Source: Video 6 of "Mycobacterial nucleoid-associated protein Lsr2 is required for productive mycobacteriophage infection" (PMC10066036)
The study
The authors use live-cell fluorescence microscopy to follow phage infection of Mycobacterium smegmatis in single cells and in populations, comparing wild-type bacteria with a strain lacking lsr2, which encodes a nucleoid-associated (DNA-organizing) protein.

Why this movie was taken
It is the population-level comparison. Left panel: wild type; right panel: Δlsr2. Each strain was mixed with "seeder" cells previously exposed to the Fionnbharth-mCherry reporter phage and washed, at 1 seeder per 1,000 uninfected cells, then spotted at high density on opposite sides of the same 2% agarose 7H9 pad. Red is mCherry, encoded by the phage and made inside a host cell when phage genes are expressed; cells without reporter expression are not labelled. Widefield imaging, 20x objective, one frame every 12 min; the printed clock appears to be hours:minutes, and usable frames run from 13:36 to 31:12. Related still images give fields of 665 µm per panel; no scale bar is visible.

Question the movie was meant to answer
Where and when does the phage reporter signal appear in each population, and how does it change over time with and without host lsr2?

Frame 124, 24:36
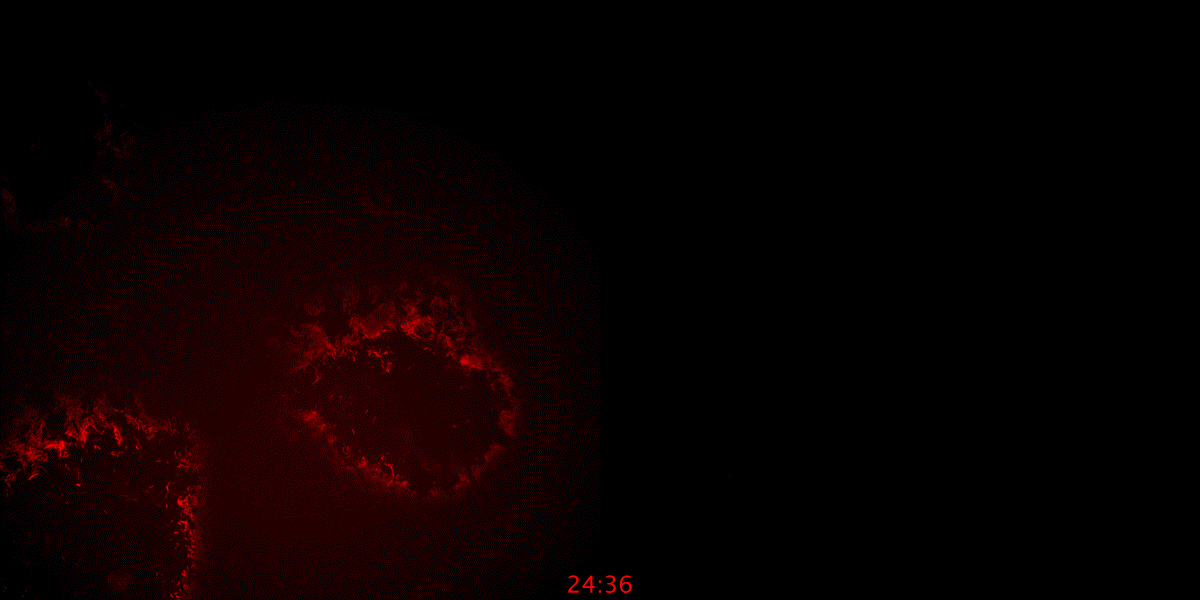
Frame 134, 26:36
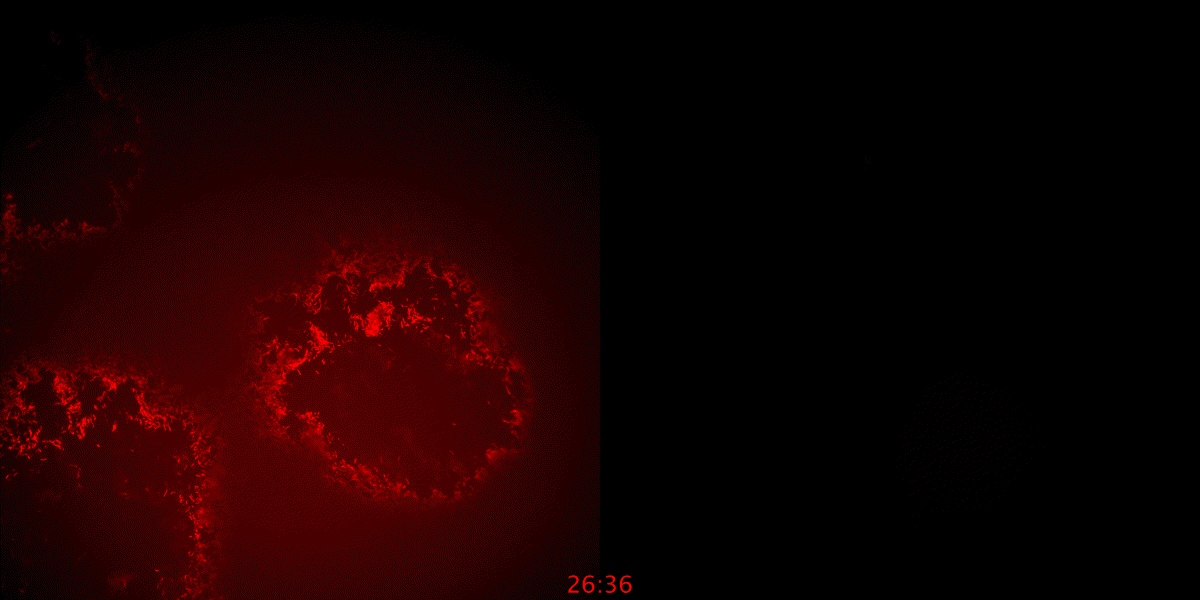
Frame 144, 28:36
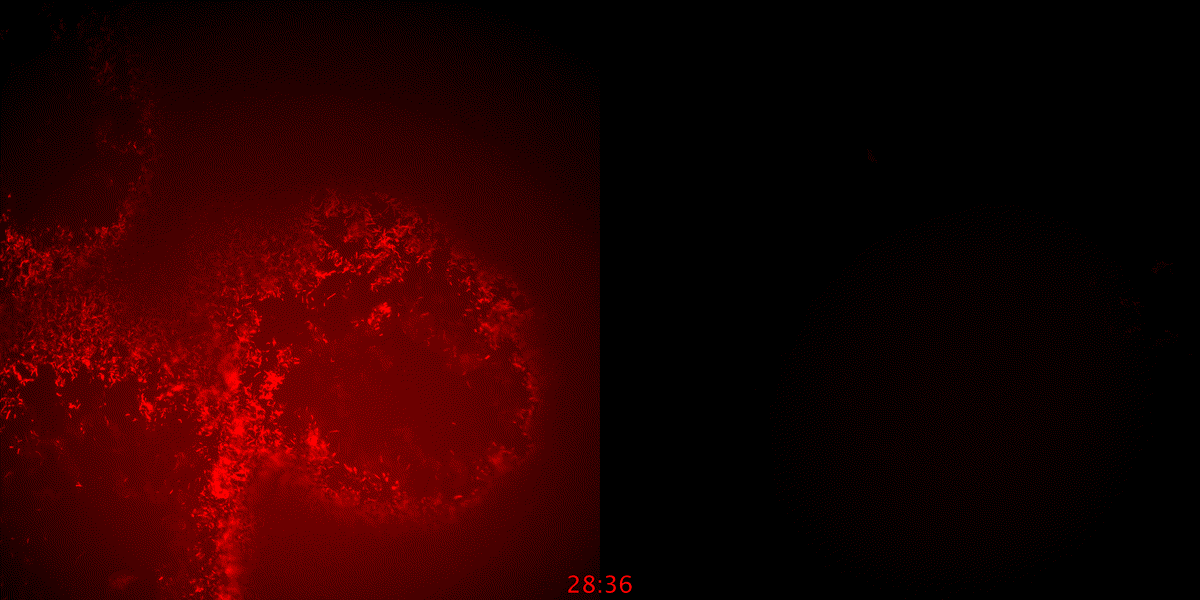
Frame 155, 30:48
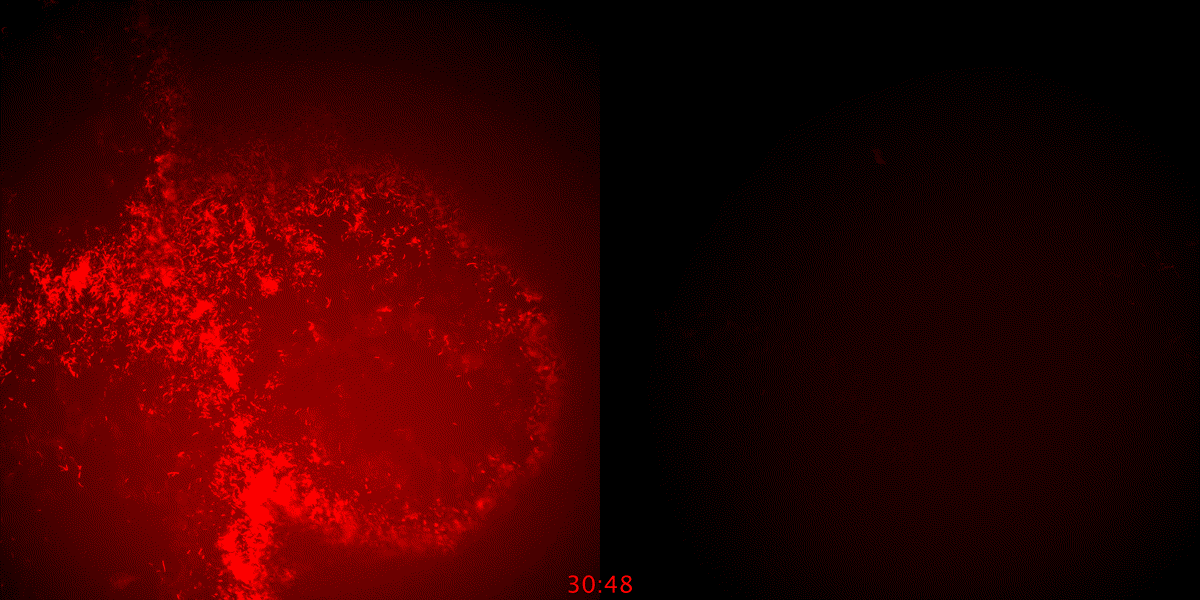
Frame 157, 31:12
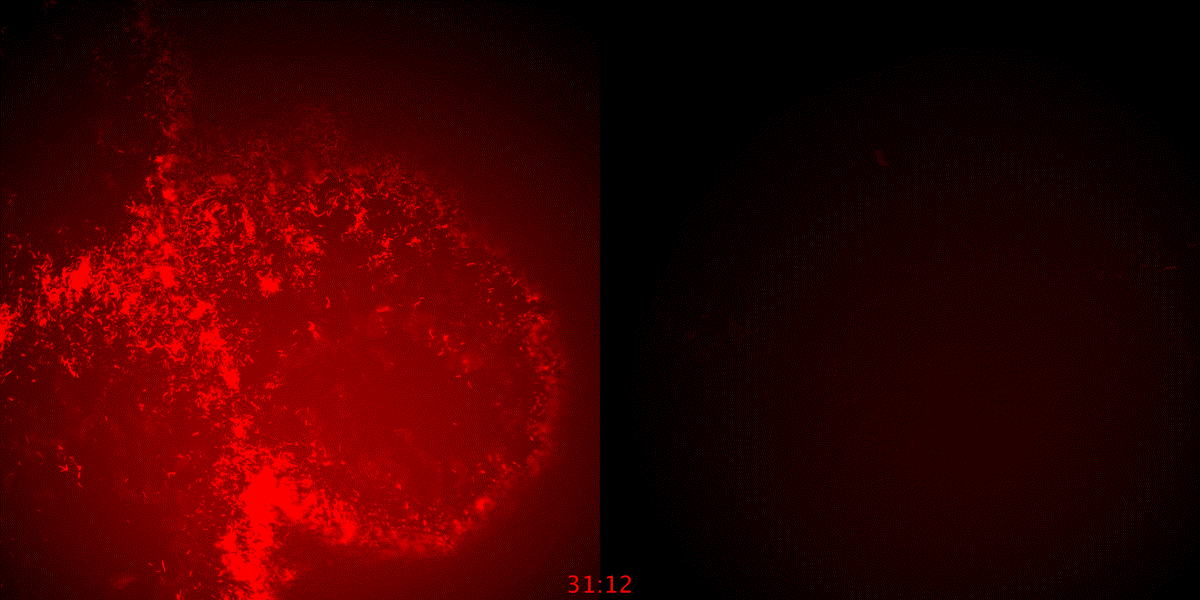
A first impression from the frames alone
Δlsr2 infection re-emerges after about five hours of near darkness, partly as a ring on an old focus. Seen: nearly all Δlsr2 cells are dark by 21:12. A spot appears near 26:00, spots form part of a ring about 20 µm in radius around an old focus by 27:36-28:00, and a faint band gains rods after 29:24. Inference: candidates are slow infections, phage held dormant in hosts, free virions waiting for hosts to resume growth, or phage variants better suited to Δlsr2. The ring location argues against arrival only from outside, although phage from the wild-type side of the shared pad is not excluded for the other sites.

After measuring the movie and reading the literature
Phage "comeback" is mostly a display effect
In bacteria lacking Lsr2, most of an apparent late return of phage infection can be explained by a rising red haze lifting faint signal above the movie's black cut-off, plus one speck that is probably debris, but one of the eight sites tested lit up too late for that and is probably new, weak infection.

What cannot be tested comes first. The movie cuts dim red to black, so whether Δlsr2 cells were truly silent from about 21 to 26 h is unreadable, and there is no Δlsr2-only pad. The first reader's second phase of infection is therefore not established.

What is seen: late red objects are real, seven against none in a negative-contrast control. At the same time a smooth haze rises across the field, from 133 lit pixels at frame 133 to 138,379 at the end. Anything faint on that haze is lifted over the cut-off.

I asked when a steady, unchanging object would surface at each of eight sites. Six, including both parts of the ring, appear within four frames of the prediction. The ring's own brightness above the haze is flat and then falls. Late pixels in its region lie a median 4 px from places lit earlier, against 17 px for random points, so it is an old site. A steady faint signal, unmasked, is enough there, though that it persisted is inferred.

Two sites do not fit. The upper spot is nine frames late; a matching particle is visible in phase at 17 and 31 h and probably at 0 h, so I read it as debris, with brightness following the haze. The upper-right rods are sixteen frames late, and stay at least thirteen late for every cut-off tried. They are probably new infection, and a rod is drawn at that place in the published 31 h panel. The left group and two band sites also gain excess, which a steady signal does not explain; the left rise is partly a clipping effect.

The published 21 h still looked like evidence of red cells inside the gap, but its spots match earlier movie frames better: 5 of 12 at frames 88-89 and 1-3 of 12 later. I no longer rely on it.

In the microfluidic Δlsr2 movie, about five new reporter-positive cells appear one after another from about 15:30 to 22:00 and no sampled frame is empty. That favours sporadic, continuing transmission, in one field that ends before 24 h. Wild type also shows late red cells, so this is not special to Δlsr2. Δlsr2 cells do release phage in the paper's growth curve.

Phage from the wild-type side, stalled phage and adapted variants remain untested. An escape mutant on Δlsr2 is known for another phage. The paper's text describes minor outbreaks absorbed by the lawn. What is left as new is one late site in one movie; raw images would decide it.

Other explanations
(1) New late infections by phage left locally: about 60% for the upper-right rods, about 40% for the left group; they can add to the main reading. For: upper right 16 frames later than a constant object would appear; a rod at the same place in the published 31 h panel. Against: weak (peak excess about 20), no clearing, and no lineage traced. (2) Phage from the wild-type side of the pad: about 10%; ED Fig 6D puts the fields several mm apart; no travelling front seen, but no Δlsr2-only pad exists. (3) Stalled or dormant phage resuming: about 5%; untested. (4) Phage variants suited to Δlsr2: about 5%; untested by sequence; no notable Δlsr2 plaques at 48 h (ED Fig 6D). (5) Optics or released mCherry at edges of lawn gaps: about 25% for the band and part of the ring; late objects lie near gaps. (6) Noise: rejected for the seven objects (7 against 0).

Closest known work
PMC10066036 (opened): same movie; minor outbreaks, reduced later rounds, and late faint rods in a figure without comment. Left as new: only the timing of one site (upper right) that a constant signal does not explain. PMC11139207 (opened, passages): phage K4JX5-Mut with tail-filament changes escapes Δlsr2 M. smegmatis; differs in phage, adsorption mechanism and plate assay; no evidence of variants here. PMC10761892 (abstract only): suspended phage replication in dormant P. aeruginosa; host dormancy not shown here. PMC10117723 (abstract only): Streptomyces regrowth into plaques, the opposite event.

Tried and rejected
Repeated frames: none. Noise: rejected. My earlier claim that the 21 h still shows red inside the dark interval: withdrawn after matching to frames. A single explanation for all sites: rejected, upper right fails. Model values for frames 134-136: unconstrained, discarded. Left-group excess before frame 150 is partly clipped, so its rise is weak evidence.

